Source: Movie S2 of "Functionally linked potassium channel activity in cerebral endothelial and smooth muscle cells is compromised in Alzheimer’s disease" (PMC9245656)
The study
The authors compare brain surface (pial) arteries from aged male APP23 mice, an Alzheimer's disease model that overexpresses human amyloid precursor protein, with those of wild-type littermates. They examine artery constriction and dilation, potassium channel currents and calcium signals.

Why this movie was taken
It is the APP23 example (18-month-old mouse) for the calcium imaging of arterial smooth muscle; a separate movie shows wild type. The isolated artery was pressurized, loaded with the calcium dye Fluo-4-AM (brighter when calcium rises) and filmed by spinning-disk confocal microscopy. Upper panel: the recording, shown dark blue to white with increasing fluorescence; resting brightness also depends on how much dye each cell took up. Lower panel: a spatiotemporal map made from the recording; each column is one active site, and an event's width is its spatial spread, its length is its duration and its colour intensity is relative calcium release. How the map's overall shading relates to playback is not explained. Printed clock 0.00 to 30.89 s; scale bar 15 µm.

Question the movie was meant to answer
What calcium events occur in the smooth muscle cells of this artery, where, how often, how large and how long?

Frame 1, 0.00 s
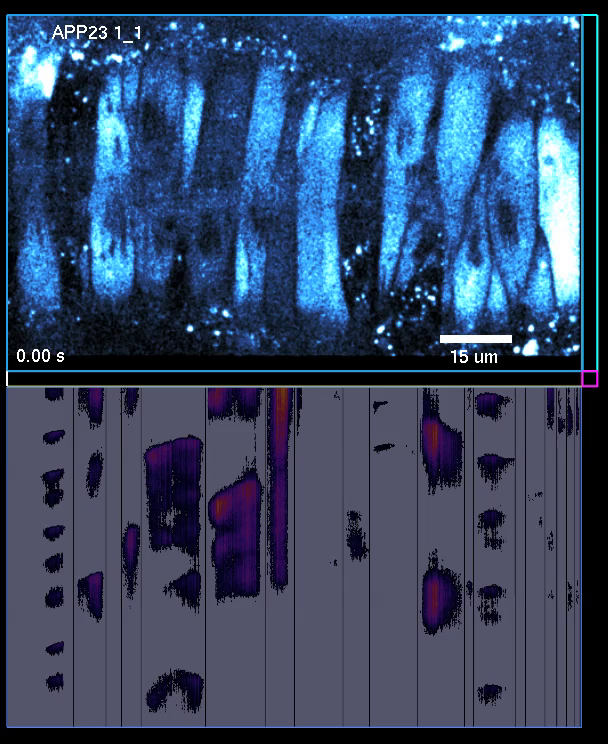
Smooth muscle cells wrap around this pial artery side by side, roughly perpendicular to its length, and their contraction sets its diameter and thus blood flow to the cortex. Known from other work: calcium drives contraction when it rises through the whole cytosol, as pressure-induced depolarization opens voltage-gated channels, or when IP3 receptors propagate a wave. Brief, local ryanodine-receptor sparks instead open nearby BK potassium channels, hyperpolarizing the cell and favouring dilation. The recording asks which of these events an aged artery with excess amyloid precursor protein produces.

At the start, Fluo-4 outlines elongated cells of very unequal brightness. One cell at the end of the segment is brightest, but a single frame cannot separate high calcium from heavy dye loading. The map already shows the recording's activity: if time runs downward over the full 31 s, several sites are active at the outset, since their events are cut off at the top edge. One site fires about nine brief events of a second or so, whereas others hold calcium up for roughly 10 to 18 s. Those durations exceed the limits used elsewhere in mouse pial arteries for sparks (under 0.4 s and under 5 µm, PMC10433456), so they are probably waves or sustained elevations. Several slanted onsets suggest calcium spreading across the site.

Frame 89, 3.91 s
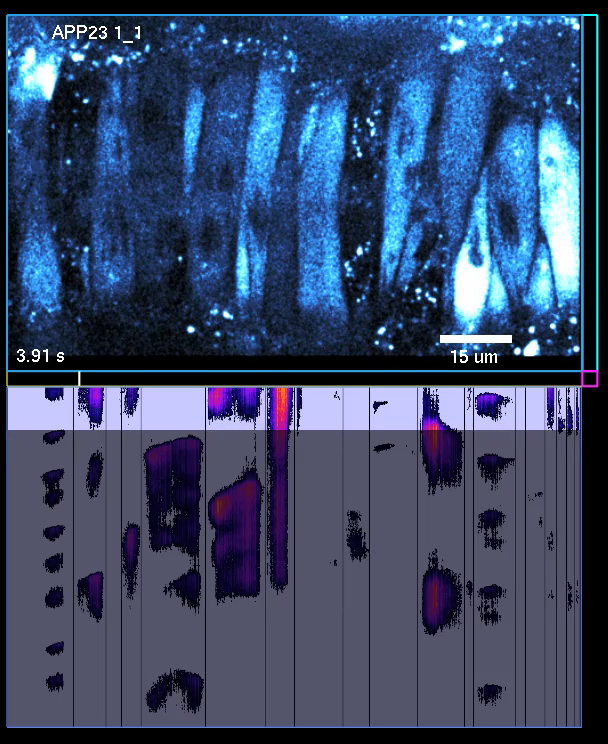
Individual smooth muscle cells are raising and clearing calcium on their own schedules. A narrow, dim mid-segment cell fires first, its Fluo-4 peaking near 1.0 s, and the wide, bright cell beside it follows, rising at about 1.1 to 1.3 s most strongly in one half and fading by 3.91 s. In the wide cell, some 35 µm of its length rises within about 0.3 s, so no travelling front is resolved. Store release may start at several sites at once, through IP3 or ryanodine receptors, or calcium may enter through voltage-gated channels. Either way, both events are far larger than a spark. By 3.20 s a spindle-shaped cell beside the brightest one fires and is still bright at 3.91 s.

Two other elongated cells dim steadily, so part of their initial brightness was elevated calcium, now probably being pumped back into stores or out of the cell. Because neighbours fire out of step, a shared depolarization is an unlikely trigger, and no clear constriction accompanies these events.

The unshaded band advances with the clock, confirming that the map runs downward over the full recording.

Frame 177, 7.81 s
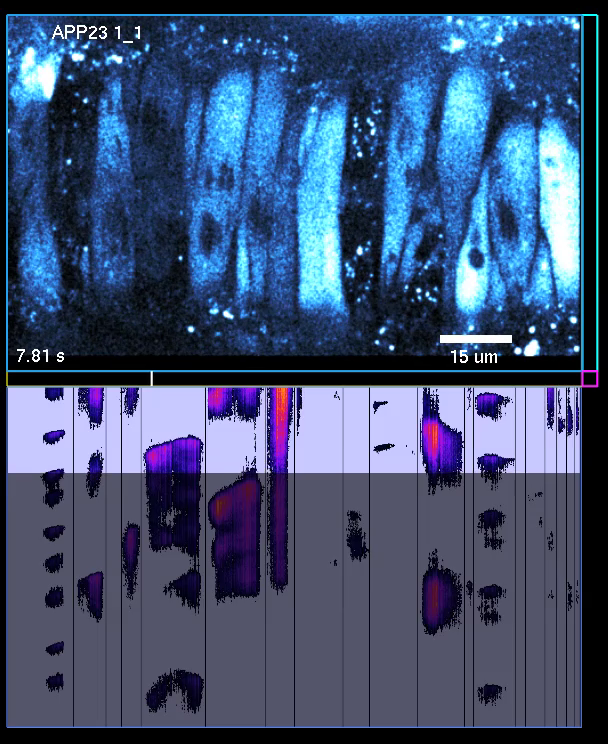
Smooth muscle cells in the same wall now show long elevations and shorter, repeating waves. A broad mid-segment cell with dark nuclear regions carries a clear travelling wave: Fluo-4 rises near one end at about 4.5 s and at the other, roughly 35 µm away, by 6.0 s, a front of about 25 µm/s. In other arteries, asynchronous end-to-end waves are tied to store release through IP3 receptors (PMC10663617). The wide, bright cell refires near 5.1 s, more strongly in the same half as before, and is still high at 7.81 s, while its narrow neighbour fires again near 6.3 s. Fast onsets with slow decay probably reflect store release followed by continued release, calcium entry or slow clearance.

A cell closer to the spindle-shaped one peaks near 4.3 s, dims by 7.10 s and brightens again by 7.81 s, probably because its stores refill and its release channels recover between waves. The spindle-shaped cell itself stays high for over three seconds before fading. Several cells start within about a second of each other, but quieter cells lie between them, and their differing time courses still favour local control. The vessel shows no clear constriction.

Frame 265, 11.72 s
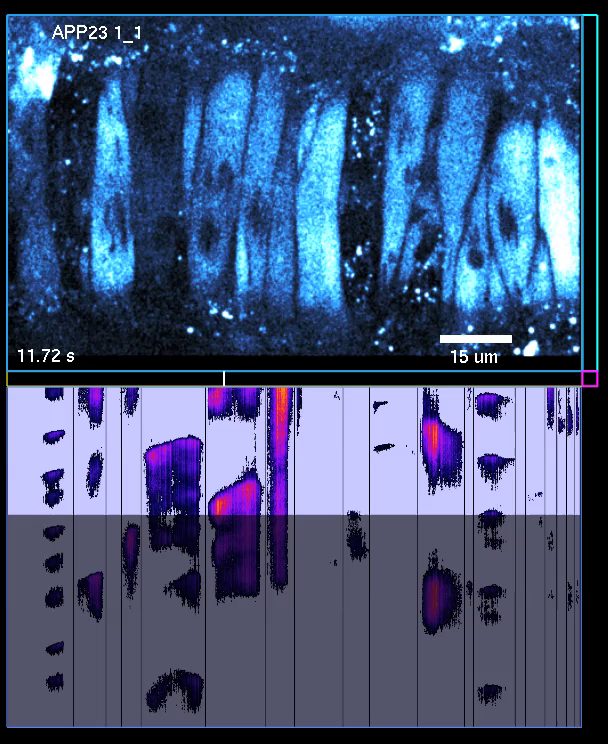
A smooth muscle cell that had cleared its earlier calcium now carries the longest wave so far. Fluo-4 rises at one end by about 8.4 s, is strong in that half at 9.05 s and reaches the far end, some 40 µm away, by 10.47 s. A front moving at roughly 20 µm/s is much faster than buffered calcium diffuses over that distance, so each stretch of store probably triggers release from the next through calcium-sensitive IP3 or ryanodine receptors. Its dim neighbour had already begun a small event at one end near 6.4 s, before this wave started, so the frames show no sign of the wave crossing the border. Calcium is still high at 11.72 s.

Beside the nucleus of the cell between the spindle-shaped and brightest cells, a spot about 3 by 5 µm flares at 9.7 s and falls back by half in a few tenths of a second. That is close to the limits used for sparks (PMC10433456), so it is the most spark-like event yet, though that end of the cell stays modestly raised. The same cell brightens more widely by 11.72 s. The spindle-shaped cell fades by about 10 s, and the broad cell with dark nuclear regions stays partly raised. The wall shows no clear constriction.

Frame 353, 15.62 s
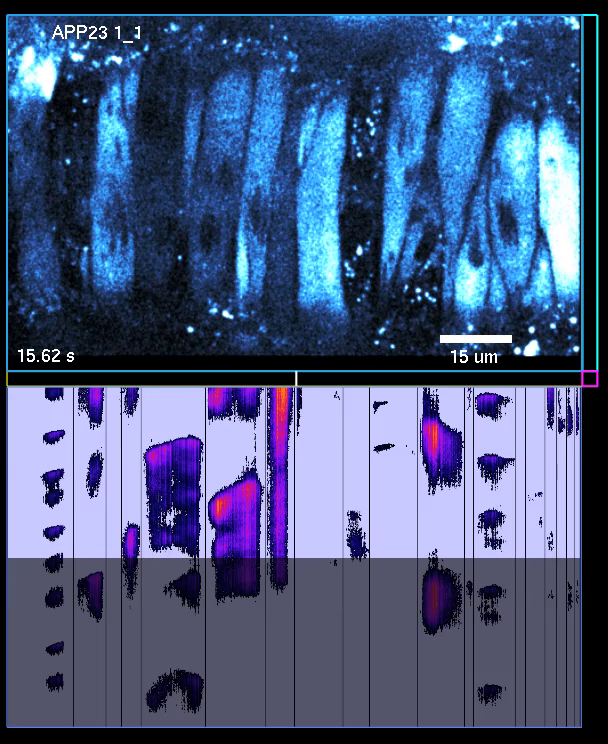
Smooth muscle cells here differ mainly in how long they hold calcium after release, and even the two ends of one cell differ. In the cell that carried the long wave, the end where it began stays high with a slow, partial decline, whereas the far end falls by about 13.2 s and then rises again near 14.7 s. Renewed release or calcium entry therefore probably offsets pumping locally. A slim cell alongside it fires strongly from about 12.6 s and peaks near 14.3 s. The broad cell with dark nuclear regions finally fades, about ten seconds after its onset, while the cell between the spindle-shaped and brightest ones climbs to a peak near 15 s and starts to fall. Such opposite changes again favour control within each cell.

The cell next to the spindle-shaped one, which peaked near 4.3 and 8.0 s, behaves as an oscillator: it flares around 13 s, falls by 14.9 s and rises again at 15.62 s. That timing fits the map's column of nine brief events, spaced about 2 to 4 s so far, probably reflecting store refilling and channel recovery. The wall still shows no clear constriction.

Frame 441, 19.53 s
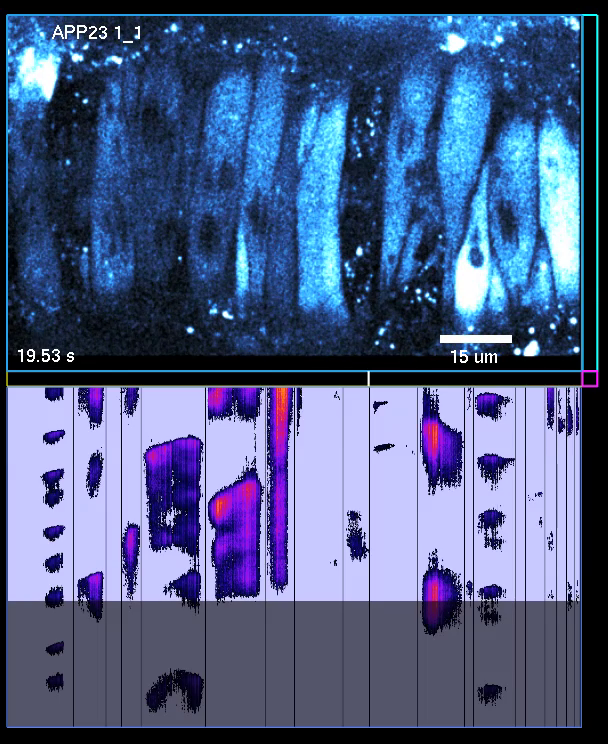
Smooth muscle cells here keep refiring individually, and release need not fill the cell. The spindle-shaped cell starts a second long calcium event: Fluo-4 climbs from about 16 s, is intense in the cell body by 18.3 s and has spread up its taper by 19.53 s. It last fired near 3 s, so stores have probably refilled, with the gradual rise reflecting regenerative release, calcium entry or both. The broad cell with dark nuclear regions refires near 17 s in one half only, matching a half-width event in its map column; the other half may still be refractory or short of stored calcium.

The dim neighbour of the long-wave cell now carries a wave of its own, weak but travelling about 35 µm from one end at 17.0 s to the other by 18.5 s. It can therefore propagate release, but starts on its own schedule. Meanwhile the long-wave cell falls back after about 18 s, and so does a slim cell beside the broad one that had stayed high since the start, showing that its brightness was partly raised calcium. The oscillator peaks again near 19.1 s. The brightest cell dims slightly. No clear constriction follows.

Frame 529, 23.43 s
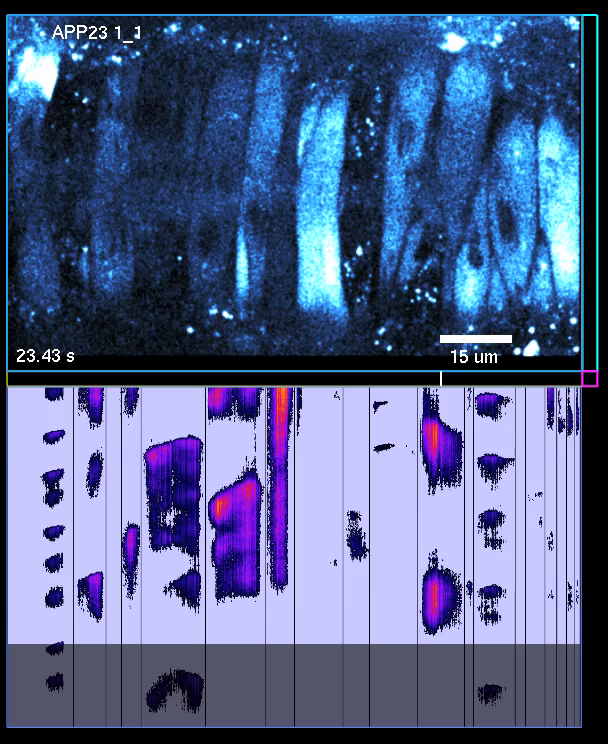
Smooth muscle cells are mostly clearing calcium now, so the wall enters its quietest spell so far. The spindle-shaped cell stays intense until about 21 s and then fades through about 24 s, ending an event of roughly seven seconds, as expected if release stops and pumps into stores and out of the cell take over. The drop looks more abrupt because its signal was near the top of the display range. The half-cell event in the broad cell with dark nuclear regions is mostly gone by about 22 s.

Two cells keep cycling. The oscillator next to the spindle-shaped cell fades until about 22.5 s, then brightens at one end by 23.43 s, the start of another wave. The map puts this about 5 s after its last onset, its longest pause yet, so refilling or recovery varies between cycles. The wide, bright cell flares near 20.4 s and again by 23.43 s, both times mainly in the half that led before, although the map scores neither event, perhaps because its baseline is already bright. No clear diameter change follows.

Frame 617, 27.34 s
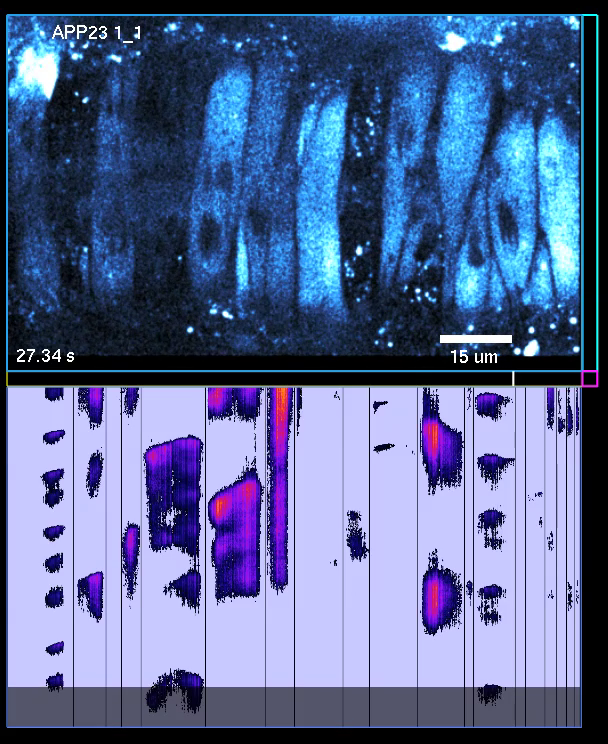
The broad smooth muscle cell with dark nuclear regions fires again, this time along its whole length. Fluo-4 first climbs near the middle of the cell, in the half that fired alone near 17 s, at about 25.7 s, then spreads both ways, to the nearer end by 26.3 s and toward the far end, where it is still arriving at 27.34 s. Spread in both directions again fits regenerative store release, but the longer path runs at only about 13 µm/s, roughly half the speed of this cell's first wave. The map also shows a weaker event than the first, so store refilling may be incomplete. The other half now joins in, supporting the idea that it was refractory or short of stored calcium at 17 s.

The oscillator completes one wave by about 24.1 s, dips near 25.4 s and fires again from 26.1 s, returning to a roughly 3 s interval after its long pause. The wide, bright cell falls back after its flare near 23.6 s, the brightest cell declines from about 25.5 s, and the slender neighbour beside the broad cell dims, all probably clearing calcium, though bleaching could contribute. The wall still shows no clear constriction.

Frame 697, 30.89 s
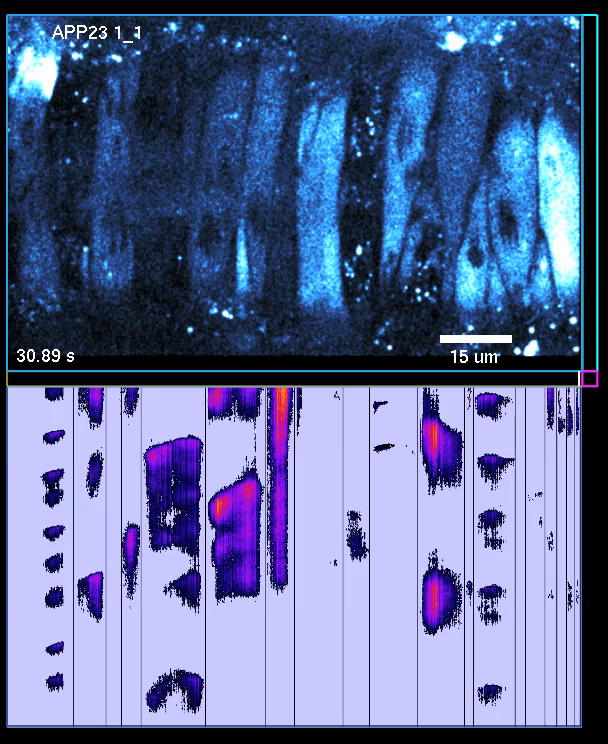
Smooth muscle cells end the recording as they began it, with staggered, cell-wide calcium events. In the wide, bright cell near the middle of the segment, Fluo-4 climbs in one half at about 27.4 s, rises about 20 µm further along by 28 s and is falling by 30.36 s, which again fits regenerative store release. The narrow cell beside it fires at nearly the same time, and its map column holds five events 5 to 9 s apart, with the longest gap last. Neighbours can thus coincide, but their earlier events did not, so chance is enough to explain it. Meanwhile the broad cell and the oscillator both fade as calcium is cleared.

The brightest cell at the segment's end rises again from about 29 s, arguing against bleaching as the main cause of its earlier dimming. The map scores no clear event there, perhaps because the fractional rise is small.

Apart from the small flare at 9.7 s, no distinct sparks stand out, though faint ones could be missed. The opposite edges of the wall keep their separation to within about 0.2 µm, so these waves have no visible effect on tone within 31 s, and any APP23 effect needs the wild-type comparison.

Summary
Smooth muscle cells in this pressurized pial artery released and cleared calcium largely as individual units. The wall had no single common rhythm: several cells were already elevated at 0 s, and others joined at staggered times. A spindle-shaped cell fired near 3 s and again from about 16 to 22 s. A broad cell with dark nuclear regions carried a wave from 4.5 s at about 25 µm/s and stayed high for roughly ten seconds. It refired in one half near 17 s, then along its length, more slowly, from 25.7 s. Another cell carried a wave over about 40 µm between 8.4 and 10.5 s and stayed elevated to about 19 s; its dim neighbour had separate events near 6.4 and 17 s. An oscillator fired about nine times, 2 to 5 s apart. A narrow cell fired five times, while the wide, bright cell beside it flared repeatedly with little scored in the map. Spreading fronts probably reflect regenerative IP3- or ryanodine-receptor release, with pumping and store refilling shaping decay and repetition. From about 21 s the wall was quieter. No constriction accompanied these events; the wall's edges kept their separation to within about 0.2 µm.

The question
The movie answers this partly. The smooth muscle cells show waves and sustained elevations, some cell-wide and some confined to part of a cell, at scattered sites along the segment. Most events last from about one second to over ten, and up to about 18 s; individual sites fire once to about nine times in 31 s. The 7.81, 15.62 and 23.43 s frames show cells changing independently, and the completed map at 30.89 s gives timing and extent, although it scores little in the brightest cells. Peak size varies among sites, but only as uncalibrated relative release. One small flare at 9.7 s, about 3 by 5 µm and 0.4 s, lies near the limits used for sparks (PMC10433456); fainter sparks could be missed. The companion wild-type recording also shows staggered cell-wide waves, so their presence is not specific to APP23, and one artery of each kind cannot reveal a difference in rate or size.

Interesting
First, all three events in the broad cell began in the same half, but the first two rose earliest near its end and the third about 10 µm nearer the middle. That half may have sensitive receptors or faster-refilling stores rather than one fixed release site. I am moderately confident; local IP3 uncaging and store-calcium imaging could test it.

Second, events start in several different cells around 15 to 18 s, and three long elevations end around 19 s. A weak shared influence, such as membrane potential spreading through gap junctions, may overlie local control. Confidence is very low: randomly shifting each cell's event times gives as much clustering of onsets as seen, so chance is enough. Voltage imaging and gap-junction block would help.

Third, only about four clear events start after 20 s, against about ten in the preceding ten seconds. The wild-type recording also slows, from about 13 starts to 7, so this is not clearly an APP23 feature. Light or dye effects, store depletion or slow fluctuation could explain it. Confidence in the cause is low; longer recordings at varied laser power would test it.

